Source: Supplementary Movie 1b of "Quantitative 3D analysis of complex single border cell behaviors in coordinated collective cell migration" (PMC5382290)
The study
The authors film border cell clusters in living egg chambers dissected from the Drosophila ovary. A cluster is a pair of polar cells surrounded by border cells, which travels between nurse cells towards the oocyte. They built software (CCMToolKit) to segment, track and measure each cell in 3D.

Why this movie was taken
It is an example of the software's reconstruction, not raw fluorescence. Clusters (wild type) expressed histone-RFP in nuclei and PH-GFP on membranes; the exact line for this movie is not stated. The surfaces shown appear to be segmented nuclei, though the caption says "nuclei and cell". Each colour is one tracked cell; light and dark grey are the two polar cells, other colours are border cells. The white frame appears to be the imaged volume; the small box at upper right seems to show it from another angle. Stacks were taken every 1 to 1.5 min in this study; no clock or scale bar is printed.

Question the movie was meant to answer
Can each nucleus or cell be followed in 3D over time, and how does each one move and change shape relative to the others?

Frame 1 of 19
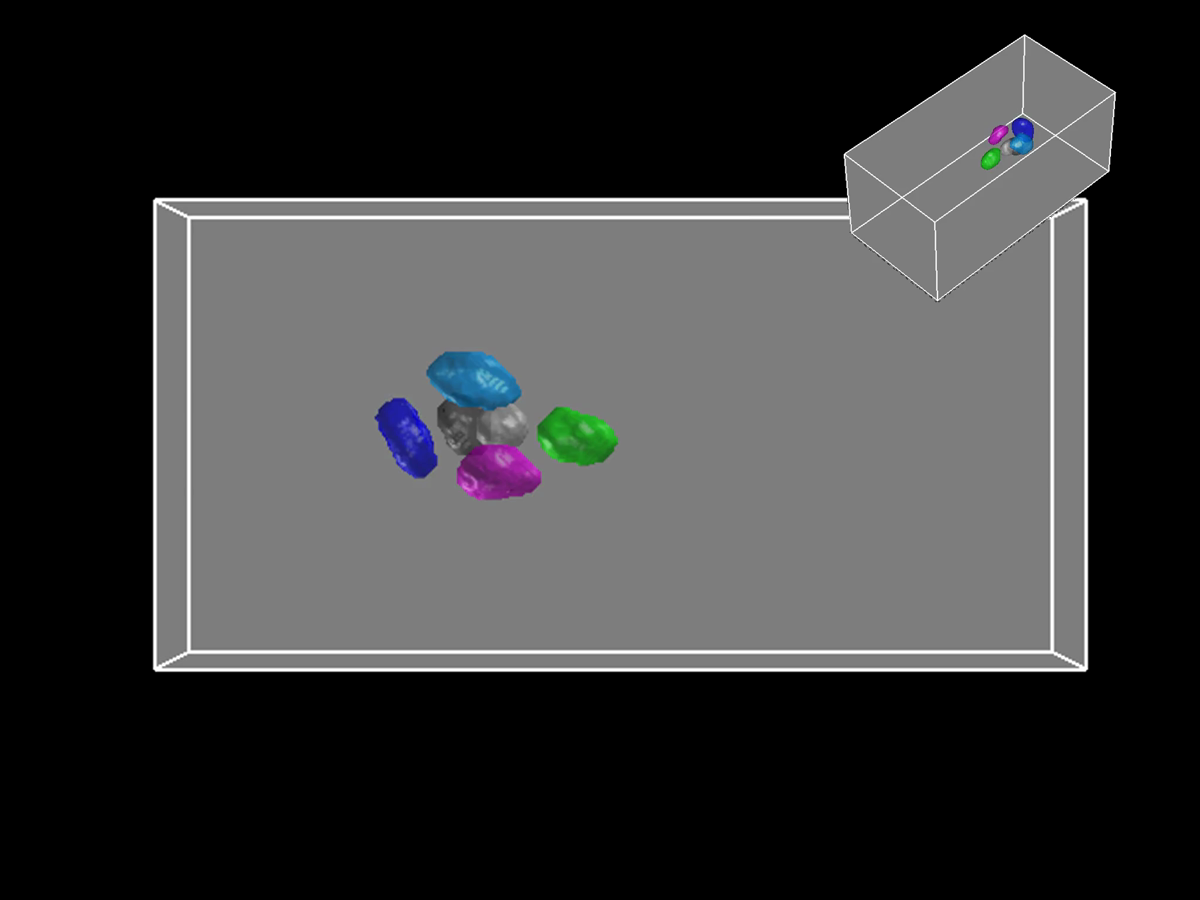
Border cells carry two non-motile polar cells through the Drosophila egg chamber, squeezing between nurse cells toward the oocyte. In other work, polar cells secrete the cytokine Unpaired, which activates JAK/STAT signalling in neighbouring follicle cells and makes them motile border cells. These then read oocyte-derived growth factors through the receptors PVR and EGFR, while Rac-driven protrusion at the front and E-cadherin adhesion to nurse cells and to each other pull the group along as one. Border cells can also exchange places, so the leader need not be permanent. Tracking each cell in 3D tests how far individuals move and deform within the collective.

Here the cluster is compact and already ordered: two small, rounded polar nuclei sit side by side at the core, with four larger, elongated border cell nuclei around them, one at each end and two flanking. The end nucleus facing the longer empty stretch of the volume is probably the leader's, its long axis lying roughly along the likely path, whereas the nucleus at the opposite end lies more across it. One frame cannot establish direction. Because these surfaces appear to be nuclei, the gaps between them are probably filled by cytoplasm, and protrusions and cell contacts are not shown.

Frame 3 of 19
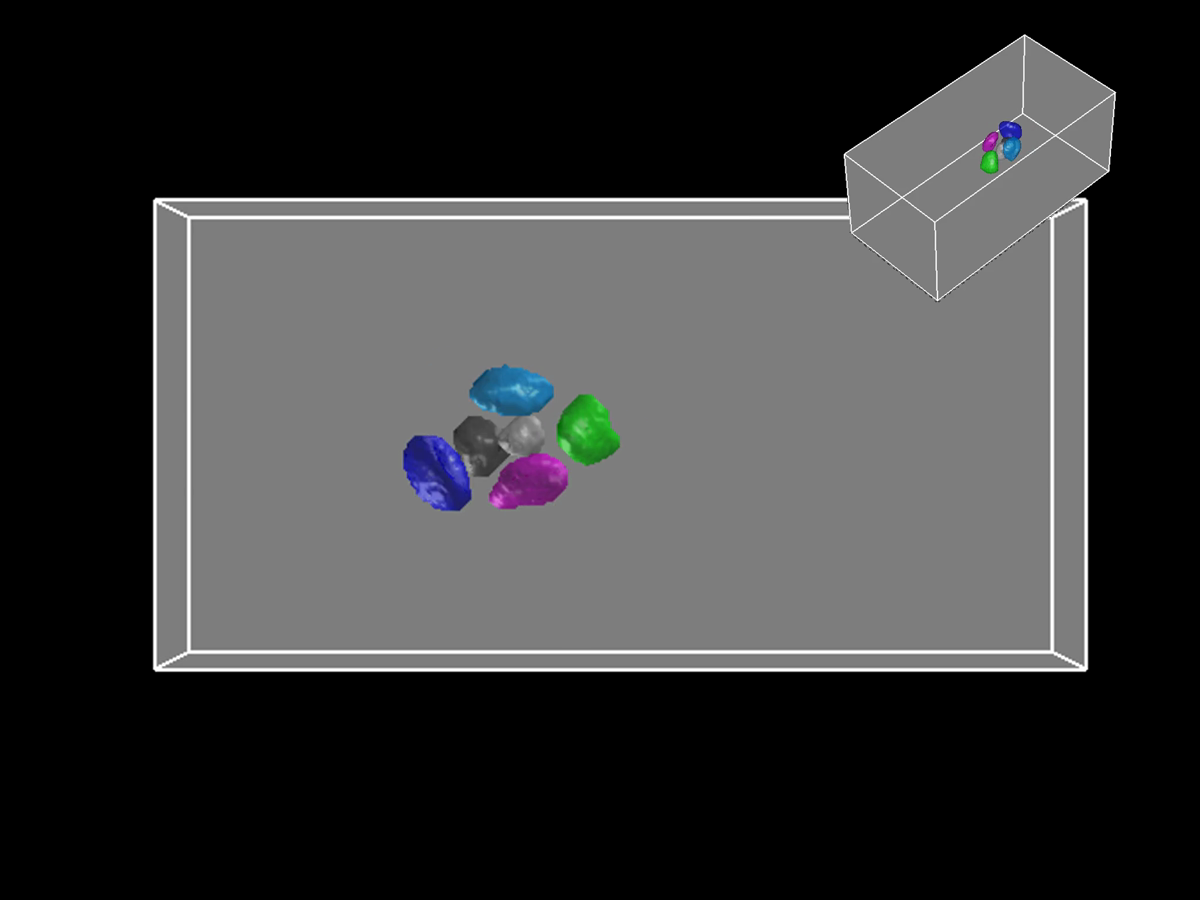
The cluster is moving toward the longer open stretch of the volume, which supports the earlier guess about direction, and it shortens as it goes. The rear nucleus and both flanking nuclei advance about three times as far as the front one, so the rear closes up on the leader. The rear nucleus also moves sideways about as far as it moves forward. Drift of the egg chamber could not produce these unequal steps, and in a companion reconstruction of this same cluster the nurse cell boundaries hardly move. The front nucleus moves mainly in the first half of the interval and then stalls while the others catch up. This fits cells pulling and yielding in turn, perhaps with rear contraction by myosin, though no force or protrusion is visible here.

The front nucleus also loses its alignment with the path and becomes broader across it. Its cell may have relaxed its forward stretch or met resistance between nurse cells, or the nucleus may simply have turned. The polar nuclei are carried along, still paired at the core, and no border cell has changed places.

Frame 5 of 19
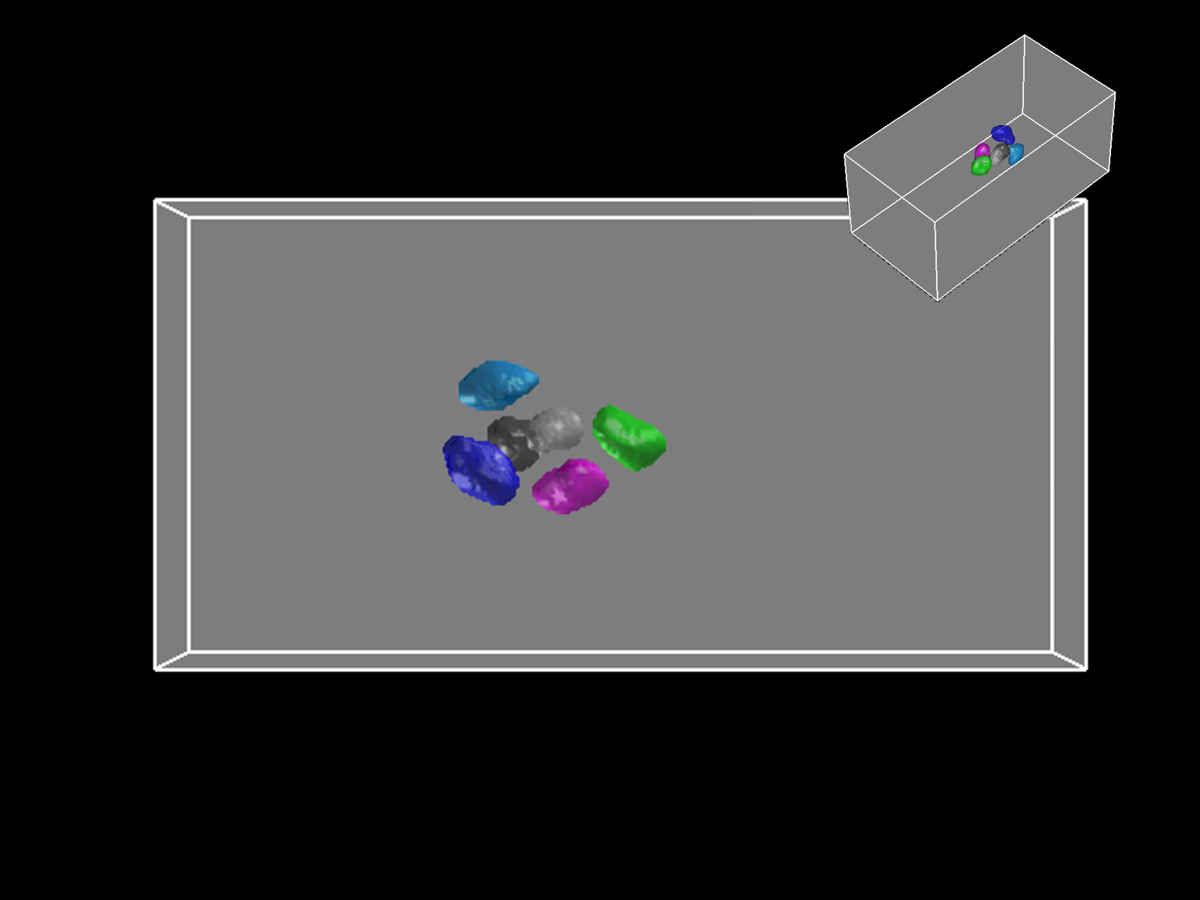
The collective keeps advancing, but one flanking nucleus drops out of step. Five nuclei, including the paired polar nuclei, move forward by similar amounts, while that flanker's nucleus slips slightly backward and away from the polar pair until it lies nearly level with the rear nucleus. Whole-chamber drift cannot explain such opposite motions. Nor does the cluster appear to turn as a rigid body, since the other flanker holds its place beside the polar cells. Nuclei alone would suggest a cell held back, but the companion reconstruction with cell outlines shows this flanker's front still touching the leader. Its front merely stops advancing while the nucleus shifts toward the back of the cell. This is a change in nuclear order, not yet an exchange of cells.

The leader stays in front. Its nucleus advances slowly at first, then surges, and ends longer along an oblique, forward-pointing axis. So the earlier stall was a pause. In the companion view the leader's forward protrusion lengthens sharply just before the nucleus surges, consistent with protrusion first and the nucleus drawn after it. The protrusion is probably Rac-driven, as in other work (PMC10693066), though no Rac signal is shown.

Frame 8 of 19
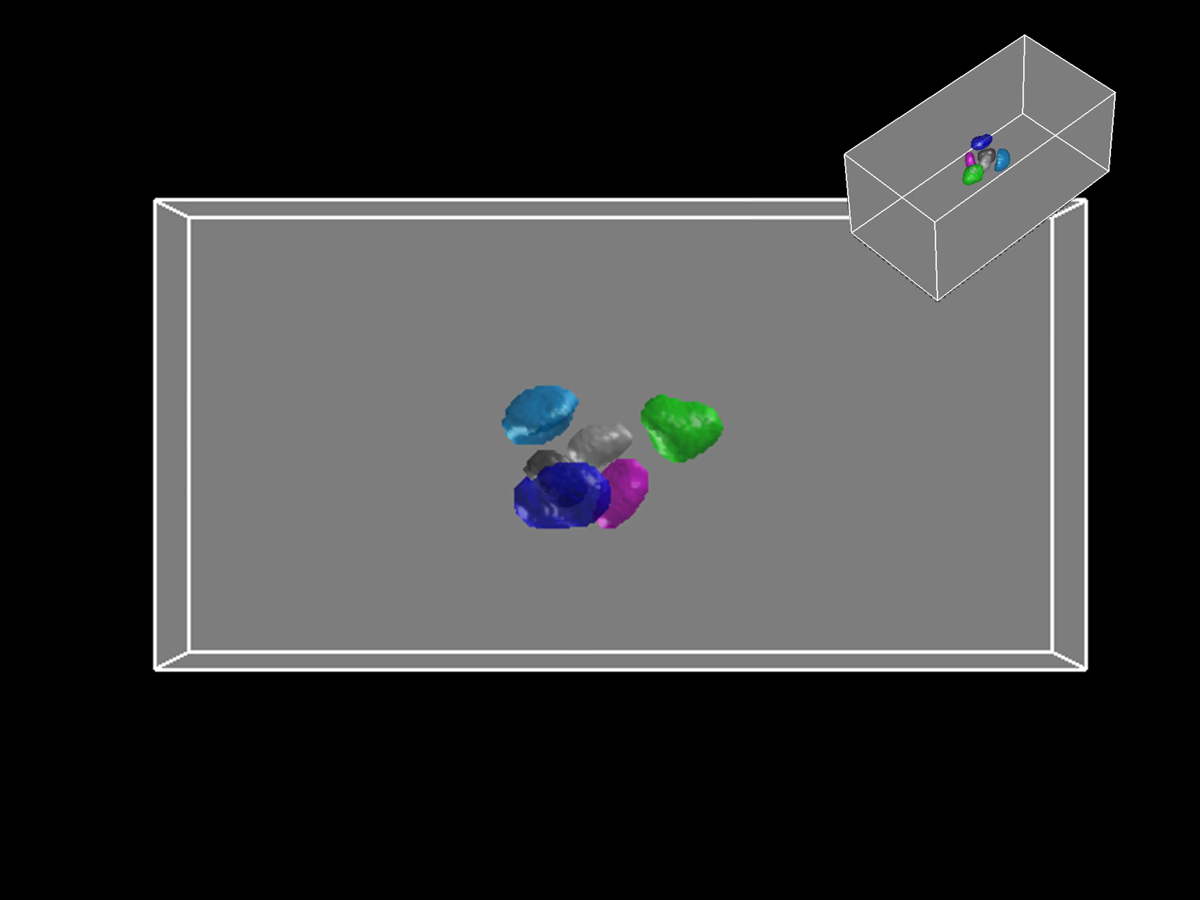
The cluster keeps advancing, but its nuclei change order: the rear border cell's nucleus overtakes that of the flanker that had dropped out of step. The rear cell's nucleus moves about twice as far as that flanker's and ends ahead of it, overlying the rear polar nucleus and part of the other flanker in this view. The angled view shows the rear nucleus staying near one face of the cluster while both flankers lie deeper, so it is travelling over that face, not pushing through the core. The companion cell outlines agree: the rear cell's body spreads over the other flanker. The overlap hides true outlines here, so I would not read these nuclear shapes as squeezing.

The lagging flanker's nucleus was not held permanently: it moves forward at first, then stops. As it stops, the leader surges, opening a gap from the polar pair, which slows. The front polar nucleus ends longer along the path, perhaps because neighbours pull on it through E-cadherin contacts, though turning could look the same. So the cluster advances by staggered individual movements, probably while contacts are remodelled, with the leader unchanged.

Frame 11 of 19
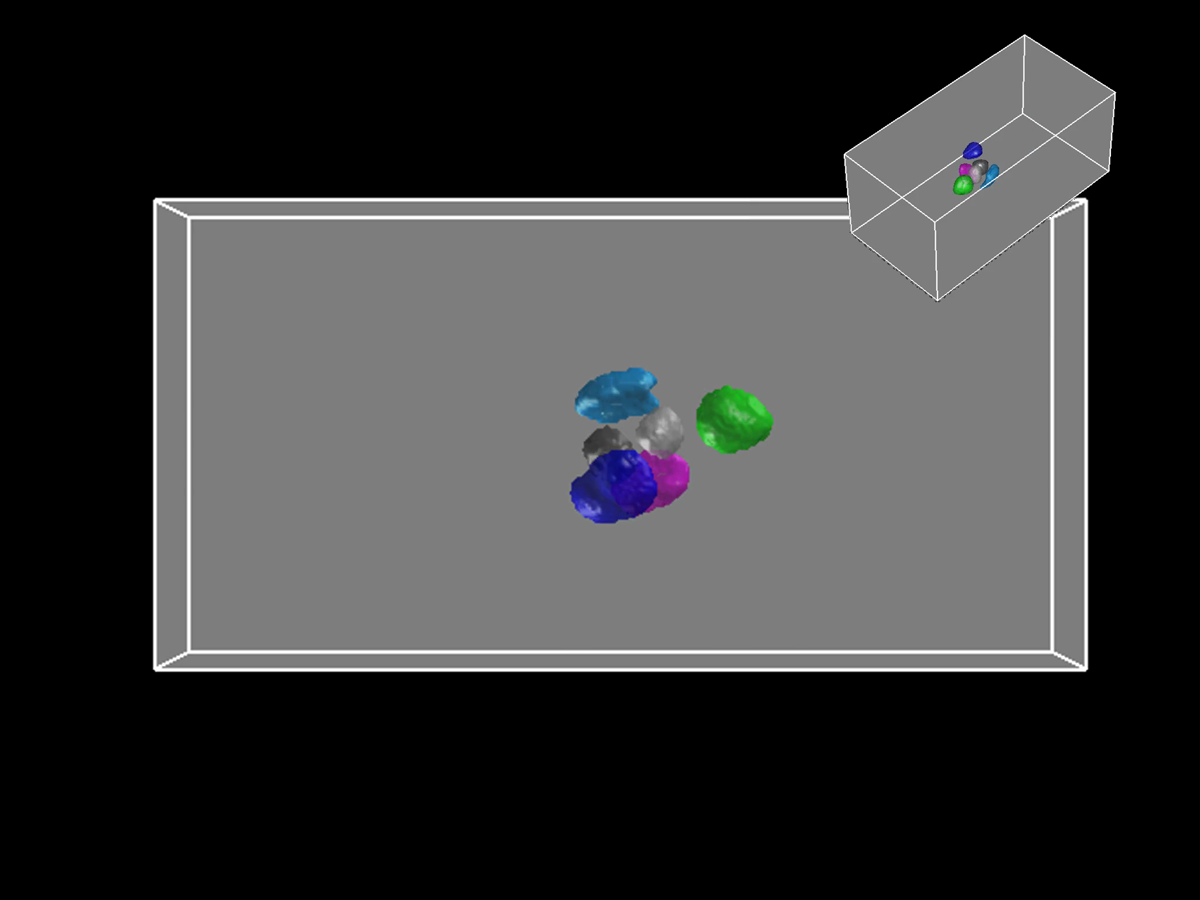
The cluster surges and then its nuclei stop almost as a unit: all six move well forward over the first two thirds of the interval, then barely advance. Egg chamber drift contributes little, because nurse cell boundaries in the companion reconstruction shift far less than the cluster. There the leader's protrusion tip keeps moving forward while the nuclei stand still, so the front had not stopped extending. The bulk of the group may have met resistance between nurse cells, or been waiting for traction at the front to build.

The nucleus of the flanker that had dropped out of step now travels farthest, about half again as far as the leader's, and draws level with the former rear cell's or just ahead of it. The overtaking I described earlier was therefore temporary, not a settled exchange. The nucleus was probably shifting forward within a cell that never lost its place behind the leader, though a pull through cadherin contacts could help. Its forked outline may be a segmentation error.

The leader stays in front, but its nucleus rounds up and its gap to the polar pair narrows slightly. The front polar nucleus also loses its elongation along the path, consistent with relaxed tension or simply turning.

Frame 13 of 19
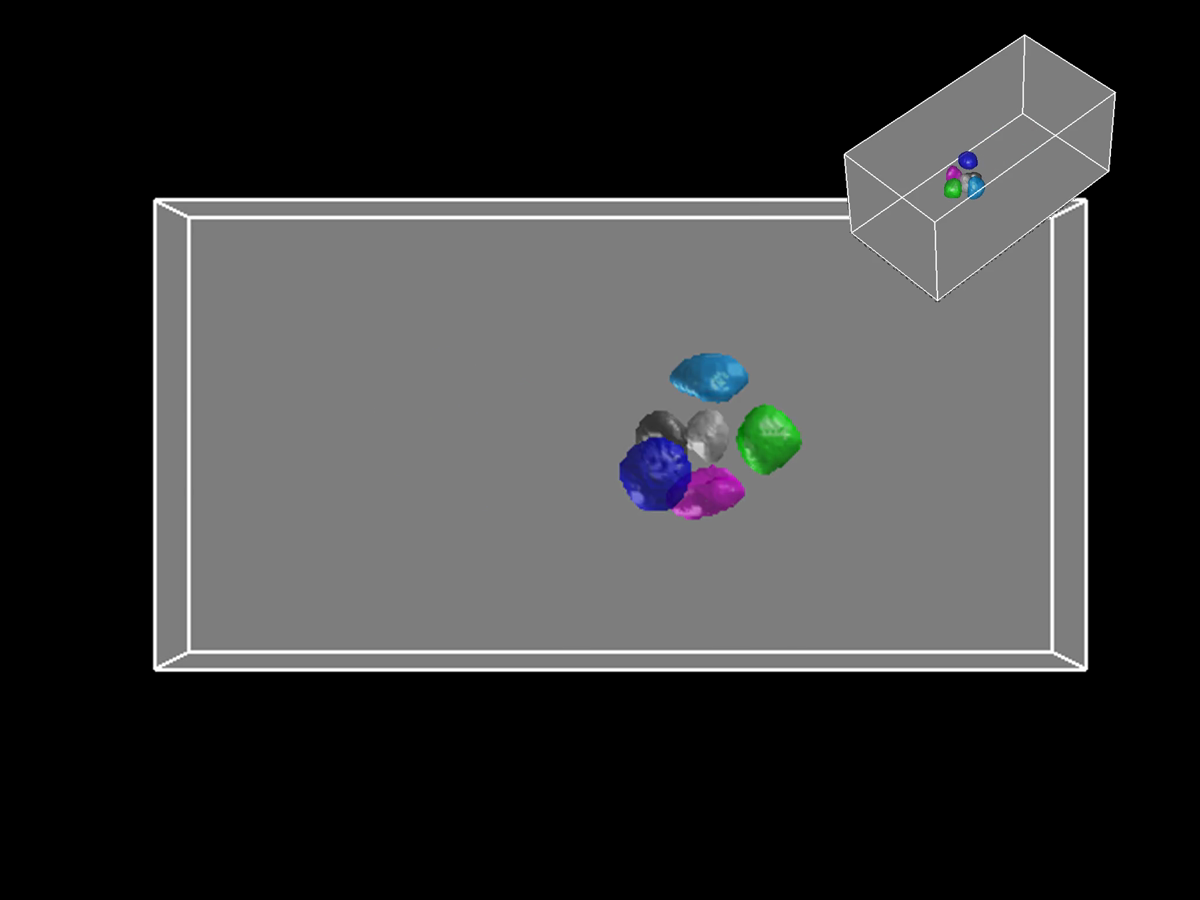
The cluster resumes moving after its shared stop, and its cells return to nearly their original order. The flanker that had lagged goes farthest again, about twice as far as the polar and other border cell nuclei and nearly three times as far as the leader. It ends beside the front polar nucleus, opposite the other flanker, leaving the former rear cell last again. The overtaking is now fully undone. The flanker's forked outline is gone, which supports a segmentation error.

The group also appears to turn slightly: the flanker advances along one side, the leader shifts toward the other, and the polar pair swings into line with the path. Border cell clusters are known to rotate in other work, but the flanker's excess movement means cells also slide past one another, probably by remodelling adhesions.

The leader's nucleus tapers forward, then shortens and broadens as the polar pair closes on it. It may be meeting resistance ahead or losing traction while neighbours catch up; turning could also change its outline.

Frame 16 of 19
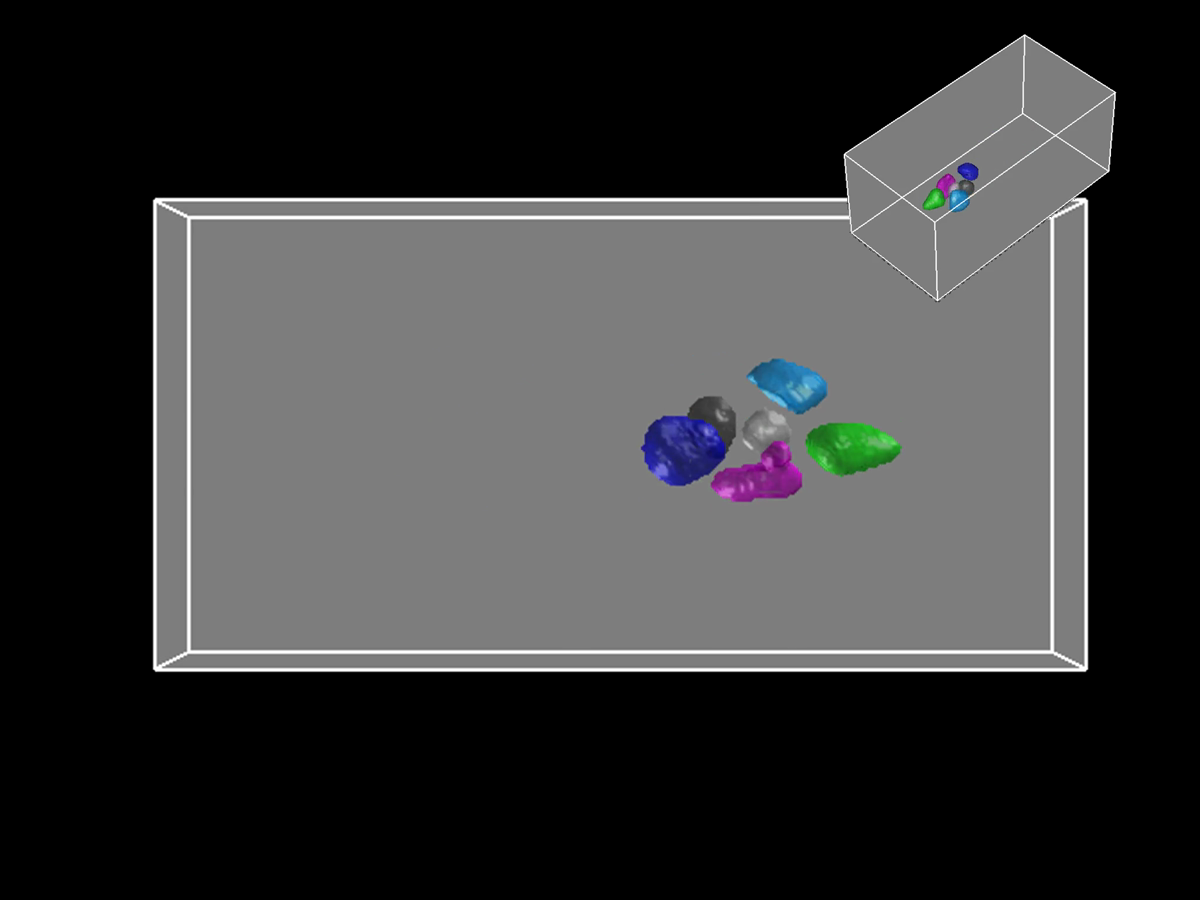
The cluster now lengthens and narrows, with the leader pulling away from the rear. The leader's nucleus travels about three times as far as the rear border cell's, stretching the distance between them by about half while the flankers draw closer together. Midway the rear nucleus slips back as the leader advances; then all six move forward together. Drift explains neither the stretch nor much of the shared step, since nurse cell boundaries in the companion reconstruction barely move.

The leader's nucleus elongates into a forward-pointing taper, so its earlier broadening was another pause. The companion outlines show it moving into the base of a protrusion that already reaches ahead between nurse cells. It is probably being drawn through a narrow passage, though turning could contribute. During the stretch the front polar nucleus briefly lengthens along the path, then rounds up, consistent with pull passed through cadherin contacts and then eased.

The rear cell moves inward behind the polar pair and stays last. The once-lagging flanker, level with the other flanker at the start of the interval, now moves clearly ahead of it, so the two flankers have reversed their original order. The other flanker abruptly gains a forked outline touching the front polar nucleus, more likely a segmentation error than a nuclear protrusion.

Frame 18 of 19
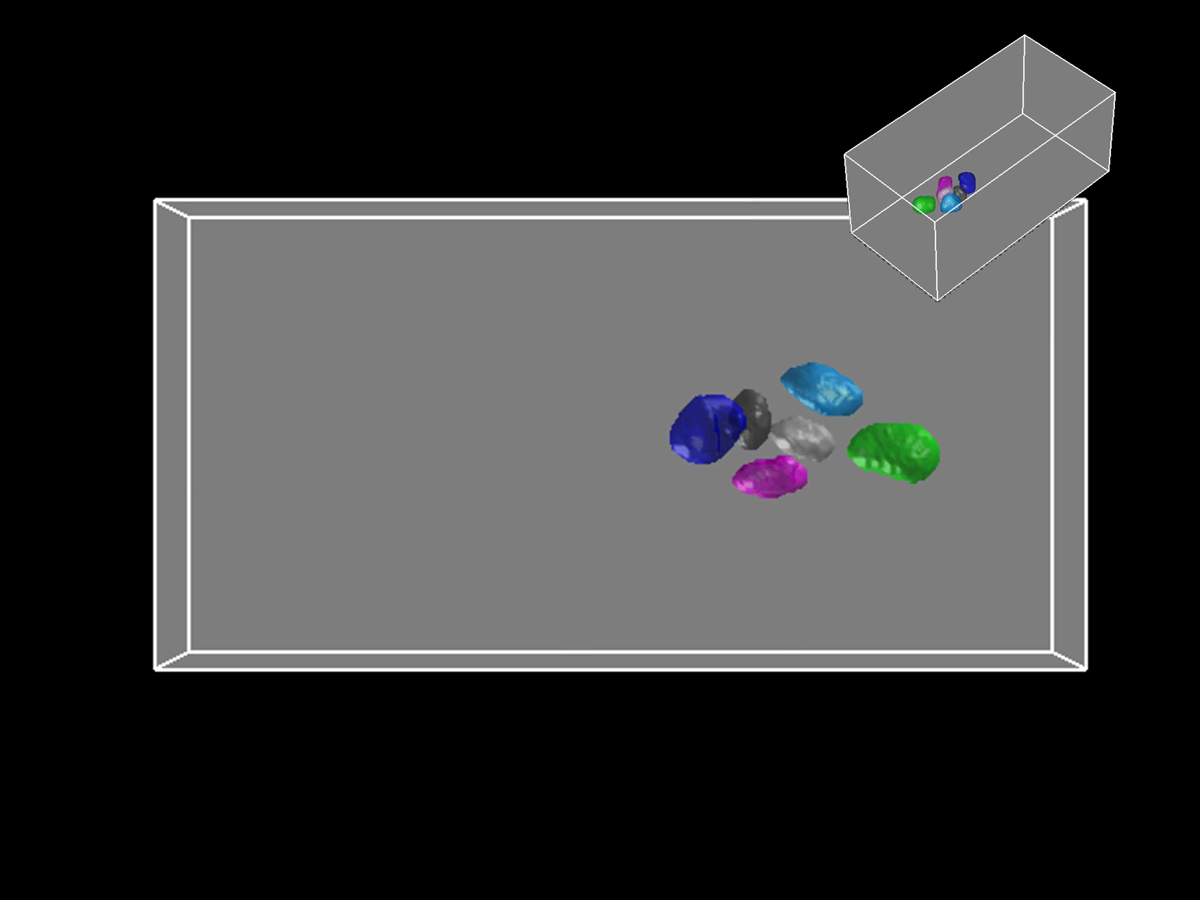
The cluster keeps migrating with its leader unchanged, but its nuclei again advance unevenly. The leader and polar nuclei advance three to four times as far as the nucleus of the flanker that had just been passed. That nucleus moves briefly, then nearly stops, slipping from beside the front polar nucleus to a level between the two. The companion cell outlines show the front of this flanker still moving forward, so the nucleus is falling back inside an advancing cell, and a cell held by a nurse cell contact is less likely. The leader makes most of its advance first and then slows, while the polar pair keeps moving steadily. The once-lagging flanker now keeps close to their pace and increases its lead over the other flanker.

The rear cell starts slowly, then moves forward and sideways behind the polar pair. The leader's nucleus loses its forward taper, perhaps after clearing a narrow passage or as its stretch eases, while the front polar nucleus lengthens along the path again. Pull through cadherin contacts could explain that lengthening; turning remains possible for both nuclei.

The passed flanker's fork vanishes apart from a small bump, and a similar one appears briefly on the once-lagging flanker, strengthening the case for segmentation errors.

